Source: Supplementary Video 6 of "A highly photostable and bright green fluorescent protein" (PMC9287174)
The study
The authors cloned a green fluorescent protein from the jellyfish Cytaeis uchidae, engineered it into a version called StayGold, and tested it as a label for structures in cells. StayGold is a dimer, so for tagging proteins they joined two copies into a tandem dimer, tdStayGold.

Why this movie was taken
It tests tdStayGold as a protein tag. Living COS-7 cells (monkey kidney line) were transfected two days earlier with EB3 = tdStayGold. EB3 is a microtubule-associated protein that binds the growing plus ends of microtubules. The single greyscale panel shows this green fluorescence; there is no second marker and no drug treatment. Wide-field microscopy, xenon lamp, ×60 water objective, 0.5 s exposure, cells in HBSS. Imaging was continuous at 2 frames per second for 30 min; the file has about 450 distinct frames, so probably about 4 s apart. The printed clock (minutes:seconds) runs from 00:00 to 29:57. No scale bar in the frames.

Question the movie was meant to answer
Where is the EB3 label in the cells, how does it move, and what happens to the signal and the cells during continuous illumination?

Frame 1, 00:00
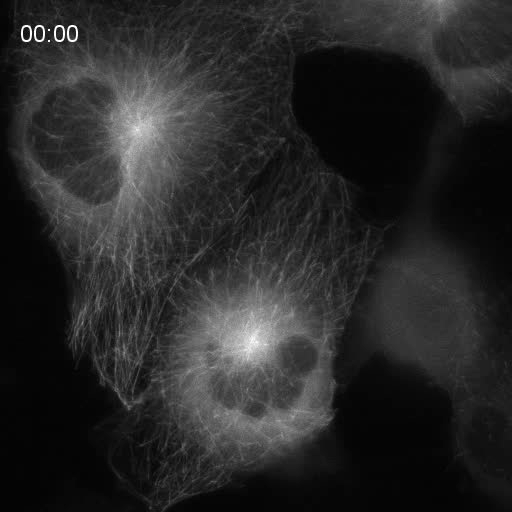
These COS-7 cells are interphase cells whose microtubules radiate from a centrosome beside the nucleus, the usual layout that organises organelle position and transport. Each microtubule has its minus end mostly toward the centre and a plus end that alternately grows and shrinks. EB3 recognises the freshly added, GTP-type tubulin at growing ends and exchanges there within seconds, so from other work a tagged EB3 appears as a short comet that moves outward and vanishes when growth stops. The experiment asks whether tdStayGold leaves that behaviour intact and stays bright under 30 minutes of continuous light.

At the start, two well-focused cells each have a bright aster next to the nucleus, where many microtubules, and probably many newly started ends, converge along with thicker cytoplasm. The nuclei exclude EB3, and the fine lines crossing them are microtubules above or below; the lower cell's dark region is lobed, probably an irregular nucleus. Toward the margins, separate streaks align with the tapering cell corners. Many streaks are longer than typical comets, so EB3 probably also coats the microtubule lattice, as happens when it is overexpressed. Neighbours express less or lie out of focus. A single frame cannot show growth; motion must come next.

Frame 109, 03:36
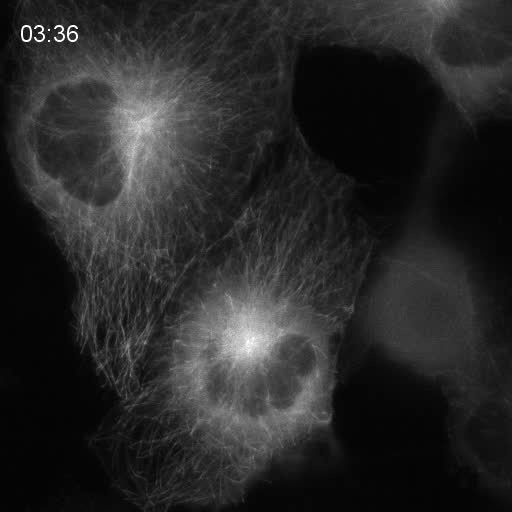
Both cells keep growing microtubules outward from their asters while holding the overall layout. EB3-labelled ends advance away from each aster, along the upper cell's arm and through the lower cell's lamella and far side alike, by roughly a third of the upper nucleus's length per minute, with no matching inward stream. That is plus-end growth; if this nucleus is about 20 µm long, the ends move near 0.1 µm per second, a little below the 8.5 to 10 µm per minute measured in another kidney line (PMC3610906). Longer filaments meanwhile stay recognisable for half a minute or more, so EB3 marks both growing tips and older lattice.

The margins also remodel. The upper cell's pointed arm keeps its converging bundle for about two minutes, then its tip loosens and blunts, probably as an adhesion weakens. The lower cell's lower margin starts as a taut, microtubule-lined edge, gives way from about 02:50, and by 03:36 bulges as a shaggy front that filaments enter; probably actin protrusion replaces cortical tension. A hooked microtubule at its lower right corner suggests an end deflected by the membrane. The lower nucleus's lobes change outline slightly, through reshaping or focus. The EB3 signal does not fade.

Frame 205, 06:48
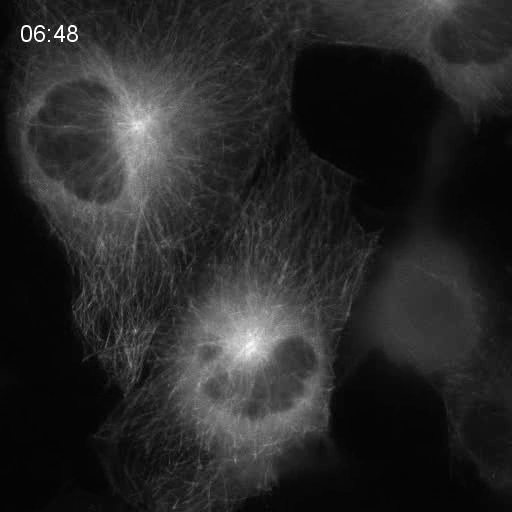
The microtubule arrays keep growing outward around stable centres, and the clearest change is in how the nuclei meet them. In the lower cell, EB3-excluding compartments on the far side of the aster become distinct: a small round one, no more than a faint spot in the second minute, is clear by about 04:20 and persists, with a larger one below it, separated from the main lobes by EB3-containing cytoplasm. This strengthens the reading of a multilobed nucleus, perhaps with a micronucleus. Microtubules and motors may be deepening the clefts, but a focus shift could also reveal existing lobes, and without a DNA marker vacuoles remain possible. The upper nucleus also gains a scalloped lower rim, with microtubules fanning across it from a tighter-looking aster.

At the edge, the lower cell's upper right corner ends as a sharp point reached by aligned microtubules, while the hooked one is gone. The upper cell's arm holds more wavy, crossing microtubules, probably buckled by growth or cortical contraction. EB3 signal still shows no fading.

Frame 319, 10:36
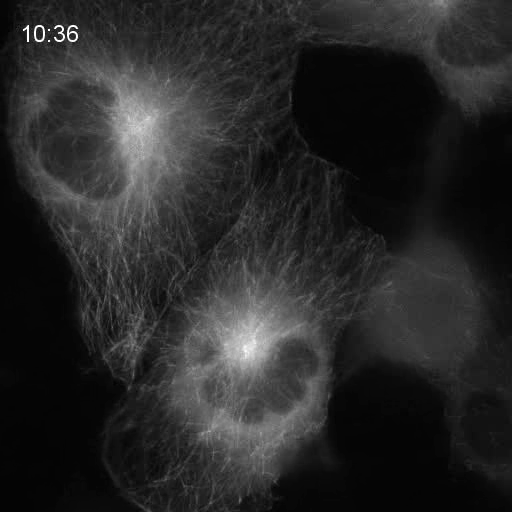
The lower cell is spreading at two edges, and its microtubules are reorganising to match. Its lower-left lamella, pointed at 06:48, rounds out within about a minute and stays mostly rounded, with small corners returning briefly near 09:12 and 10:00 and some EB3-coated microtubules curving along its rim. Probably actin pushes the membrane out while arriving microtubules bend along the cortex. On the opposite side, an EB3-containing patch with short fanned filaments appears against the dim neighbour from about 08:00, and by 10:16 filaments from the lower cell run straight into it, so this cell probably extends a second protrusion over or under its neighbour. The sharp corner above it lasts until about 09:20, then blunts, perhaps after an adhesion released. Facing the upper cell, a straight border lined by aligned microtubules becomes clearer from about 08:40, whereas the upper cell's arm keeps its tip while its outer prong draws in.

By 10:36 the upper aster looks looser, more filaments cross both nuclei, and the lower cell's small round compartment is indistinct. A focus shift explains these together, which weakens my earlier suggestion of deepening nuclear clefts. EB3 still labels fine filaments brightly, with no bleaching or rounding up.

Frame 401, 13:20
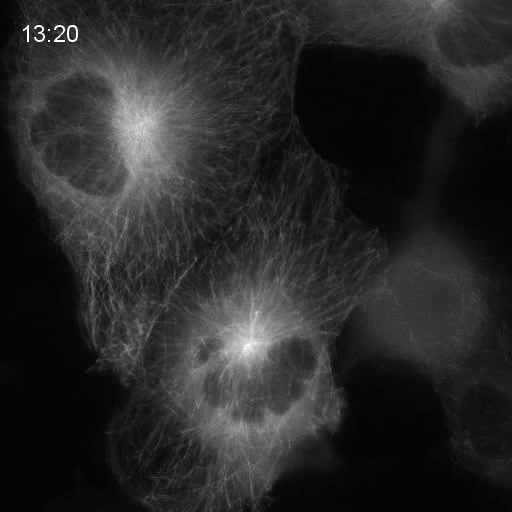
The lower cell's array now shows its organising centre more plainly: long EB3-coated microtubules converge on one compact focus, as expected of a centrosome, and by 12:52 many fan across the nucleus. This could be real tightening by minus-end motors such as dynein, or a focal plane closer to the centrosome. The small EB3-excluding compartment beside the aster is distinct again from about 11:28 and stays so, meaning its faintness at 10:36 was probably focus rather than loss; a lobe, micronucleus or vacuole all remain possible.

The same cell begins a new protrusion on its right flank, beside the nucleus. A small bulge shows by about 12:28 and becomes a ragged, EB3-containing fringe by 13:20, probably actin-driven ruffling with microtubules following. Its extension against the dim neighbour persists, still fed by filaments. Meanwhile the dark gap between the two bright cells becomes less continuous as microtubules from both sides reach it, suggesting closer contact or overlap. The upper cell's arm stays anchored but its tip frays. EB3 labelling remains bright, so neither bleaching nor gross light damage is evident.

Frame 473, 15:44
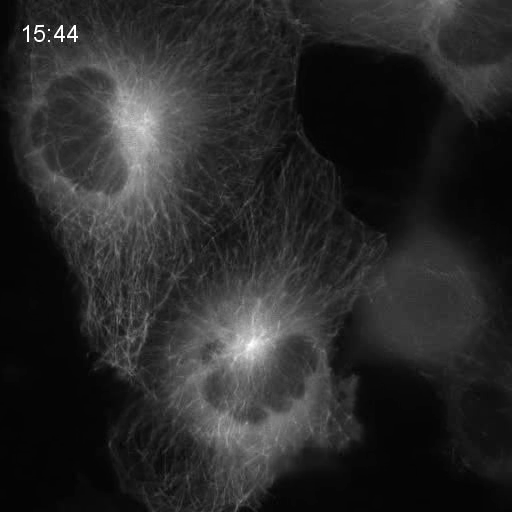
The lower cell keeps pushing out its new right-flank protrusion, and EB3-labelled microtubule ends follow it. The ragged fringe lengthens gradually after 13:44, and by 15:44 it projects as an irregular, notched sheet with short filaments and bright points inside. Actin assembly probably drives this growth, with uneven adhesion or ruffling leaving the jagged edge, but actin is unlabelled.

In the same cell, a band of microtubules from the centrosome runs between the small EB3-excluding compartment and the main nuclear lobes, clearest from 14:08 onward. That microtubule-filled cleft fits a lobe or micronucleus, without excluding a vacuole.

The upper cell's arm trades its aligned streaks for a mesh of wavy, crossing filaments as its tip blunts, probably because microtubules buckle when the edge relaxes or retracts. The dark seam between the cells reappears in places around 14:56 to 15:20, so my suggestion of closer contact was partly a focus effect. EB3 labelling shows no obvious fading.

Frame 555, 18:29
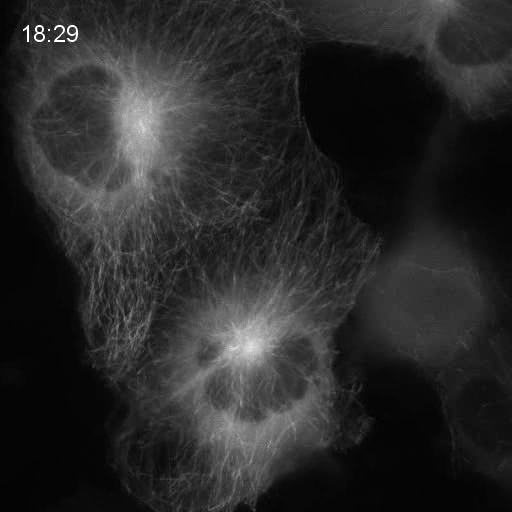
The lower cell gathers microtubules into a tight bundle through its nuclear cleft. From about 17:37 to 18:01 the band between the small EB3-excluding compartment and the main lobes sharpens into a straight cable reaching from the centrosome into the cytoplasm beyond, and it is still there at 18:29. Probably the nuclear surfaces channel growing ends into this gap. In the upper cell, filaments similarly set off a small lower pocket of the nucleus, though focus may contribute.

The right-flank protrusion peaks near 16:00 and then collapses: its base dims, its tip folds into a brighter rim, and curled filaments remain. As it does so, a round EB3-excluding body sharpens at its base, clear from about 16:05 to 17:25 and faint afterwards. Ruffles that fold back are known to seal off macropinosomes (PMC8355319), so this is probably one, but no fluid marker tests it.

Where the two cells meet, a dark seam becomes clearer, and by 17:05 to 18:01 the upper cell's microtubules run along it, probably deflected by its cortex; by 18:29 they cross in a tangle there. This favours abutting edges along this stretch. The upper arm's tip also blunts. EB3 labelling remains bright.

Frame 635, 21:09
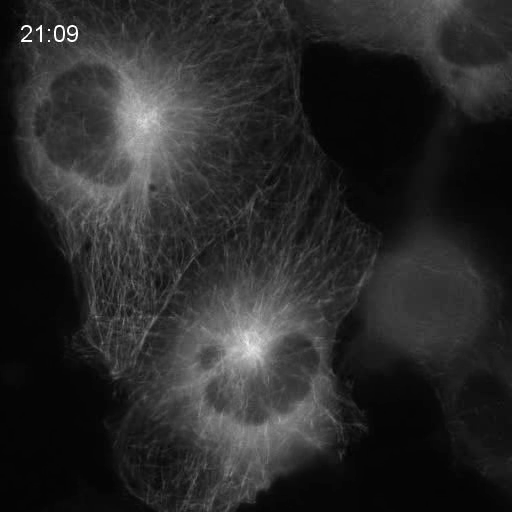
The lower cell pushes past the upper cell's arm. From about 19:40 a fan of short filaments spreads beyond the arm's outer side, and by 20:33 to 21:09 straight microtubules run from the lower cell's side across the base of the arm toward it. Ends in the fan advance away from the lower cell's aster, so it is most likely that cell's lamella sliding over or under the arm. The cells therefore overlap here, although higher up they still meet along a seam.

Along that seam the tangle at 18:29 gives way within about half a minute to aligned segments, and by 20:41 to 21:09 EB3-coated microtubules form a nearly continuous line down to the arm tip, longer than the partial lines seen there since the start. Growing ends probably meet the cortex and follow it. The arm, blunted earlier, narrows to a point where microtubules converge, so its loosening was reversible.

The lower cell's right-flank protrusion becomes a pointed fringe that straighter microtubules enter, without regaining area. The cable in the nuclear cleft loses prominence after about 19:21. In the upper cell, a small round EB3-excluding spot appears near the aster at about 18:45 and stays, with others toward the arm; these are probably vacuoles. Fine filaments remain clear.

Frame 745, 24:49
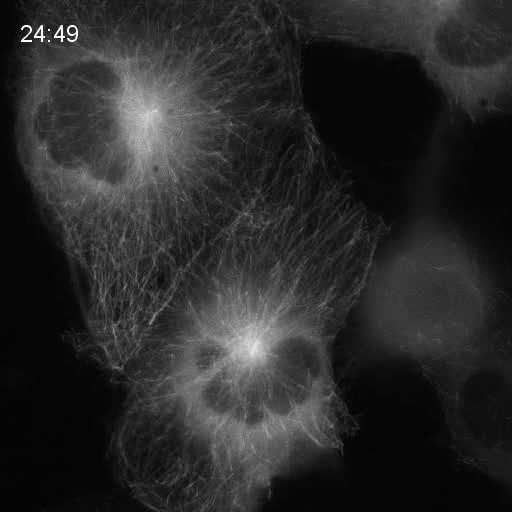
The two cells keep their shared border as a lasting guide for microtubules while replacing the microtubules that line it. The EB3-coated line is nearly continuous until 21:45, loosens by 22:25, is kinked at 22:57, then runs as a thicker, partly doubled track from 23:37 to 24:13. At 24:49 it still spans most of the border, with one bright straight stretch and crossing filaments at its end away from the arm. Probably new ends keep reaching the cortex and turning along it as older ones shrink or buckle.

The arm tip holds, and the fan of filaments beyond it persists. Ends there keep advancing away from the lower cell's aster, and filaments still cross the arm base, so the lower cell's lamella remains over or under the arm.

The upper nucleus's lower pocket, hidden at 21:09, is back by 21:45 and stays distinct to 24:13: it is more likely a lasting lobe, visible only at some focal levels. The lower cell's cleft bundle likewise returns by 22:57. In that cell's rounded lamella, curved microtubules follow the rim more closely by 24:49, while the right-flank fringe draws in slightly. The small round EB3-excluding spot near the upper aster persists. Fine filaments stay well resolved, without bleaching or rounding up.

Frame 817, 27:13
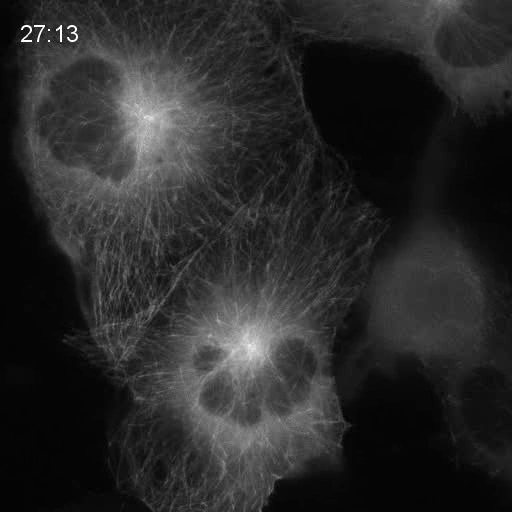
The upper cell turns over the microtubules along its border with the lower cell without losing the line. Thick, partly doubled tracks at 25:37 become a thinner line at 26:01 and, by 26:49 to 27:13, a nearly continuous curve to the arm tip, which supports cortical guidance of successive ends. Inside the arm, the crossing mesh gives way to straighter, more parallel filaments, probably as new growth follows the tapering margin. Beneath or above its tip, straight filaments from the lower cell cross the arm into the fan outside, plainest near 25:37 and 27:13, so the cells still overlap there. On the upper cell's free side, a smooth shoulder with diffuse EB3 and few filaments swells above the arm by 27:13, probably a new ruffle that microtubules have yet to enter.

In the lower cell's rounded lamella, the rim-following microtubules become sparser. The right-flank fringe shrinks to a few short spikes, while the concave margin below it begins to fill with a smooth lobe.

The lower nucleus shows its lobes as separate rounded compartments, with EB3-coated microtubules radiating through the clefts. A multilobed nucleus remains most likely, though focus contributes. Fine filaments remain clearly labelled after 27 minutes, without bleaching or rounding up.

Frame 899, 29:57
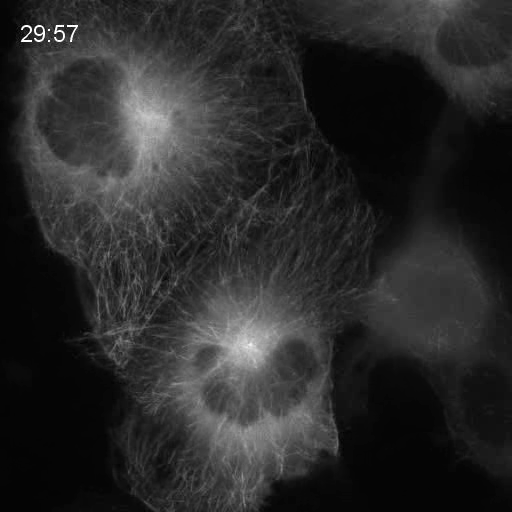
The lower cell converts its ruffled right flank into a smooth, taut edge. The short spikes draw in, and from about 28:09 the margin straightens into a slightly concave arc ending at a pointed lower corner, lined with EB3-coated microtubules by 29:57. Contractile actin pulling between adhesions probably shapes this arc. Higher on the same side its pointed corner blunts, while a patch brightens against the dim neighbour from about 28:30 and filaments run into it from the lower cell by 29:25, as in the extension seen there around 10:00; probably this cell reaches over or under its neighbour again.

Along the shared border, the microtubule line breaks up by 28:33, partly re-forms by 29:29 and ends as looser parallel tracks. Lower-cell filaments still cross the upper arm into the fan beyond its tip. The upper cell's swollen shoulder is entered by filaments by 29:57. The small nuclear compartment and cleft bundle persist, as does the round spot near the upper aster.

After 30 minutes of illumination, ends still grow outward at the early pace and mean EB3 signal in each bright cell is within about 4% of its start, without rounding up. Frame-by-frame display scaling could in principle hide fading, but nothing here suggests it.

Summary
In these interphase COS-7 cells, microtubules radiate from a centrosome beside the nucleus, and labelled ends keep growing outward from it for 30 minutes. From other work, EB3 binds GTP-type tubulin at growing plus ends; here long filaments also stay labelled for half a minute or more, so it probably coats the lattice too. Both asters stayed beside their nuclei as the periphery changed. The lower cell rounded out its lower-left lamella, reached toward the dim neighbour from about 08:00 and again at the end, and pushed a ragged fringe from its right flank from about 12:28. That fringe peaked near 16:00, folded back while a round EB3-excluding body, probably a macropinosome, sat at its base, and became a smooth concave edge by 29:57. From about 19:40 the lower cell most likely also slid a lamella over or under the upper cell's arm. The arm blunted around 15:44 to 18:29 and narrowed again by 21:09. Actin probably drove these shape changes. Along the border between the cells, partial microtubule lines were present from the start, and a nearly continuous one lasted from about 20:45 to 28:10. Microtubules also filled clefts between the lower cell's EB3-excluding compartments, probably nuclear lobes, whose visibility varied partly with focus.

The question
The movie answers most of this. EB3 marks asters, fine filaments and peripheral streaks, and is largely excluded from the nuclei (00:00, 15:44, 29:57). Labelled ends move outward from the asters in every sector examined, with no matching inward stream, by about a third of the upper nucleus's length per minute, and the pace is the same early and late. Taking that nucleus as about 20 µm long, this is near 0.1 µm per second, somewhat below the 8.5 to 10 µm per minute of another kidney line (PMC3610906) and below EB3 comets in HT-1080 cells (PMC8606533); without a scale bar the absolute speed is only an estimate. During illumination, mean signal in each bright cell ends within about 4% of its start and fine filaments stay equally sharp. The cells keep remodelling without rounding up, though a few small round EB3-excluding spots, probably vacuoles, appear in the upper cell after about 18:45. Without an untagged or unilluminated control, subtle effects of the tag or light are untested, and frame-by-frame display scaling cannot be strictly excluded.

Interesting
First, microtubules repeatedly line the cell border (24:49), yet at the arm tip lower-cell filaments cross straight past it (25:37, 27:13). The cells may abut along one stretch and overlap at another, with cortex guiding ends only where they abut. I am confident of the line and fairly confident of the overlap, less so of the mechanism. Membrane and cadherin markers, z-stacks and loss of CLASP or APC would test it.

Second, the lower cell's aster sits among several EB3-excluding compartments, with a microtubule bundle in one cleft (18:01, 29:57). Microtubule forces may shape a lobed nucleus, or lobes may simply channel growth. Lobes are likely, but a micronucleus or vacuole remains possible. DNA and lamin markers, and nocodazole or dynein inhibition, would distinguish these.

Third, labelled streaks are long, and many filaments in the upper arm are wavy (15:44), although normal EB3 comets are only about 1 µm long (PMC8606533). Excess EB3 may coat the lattice and slow or stiffen growth, while edge retraction may buckle filaments. I am fairly sure of lattice coating and unsure of its effect. Comparing endogenous-level tagging with overexpression, alongside labelled tubulin, would test this.

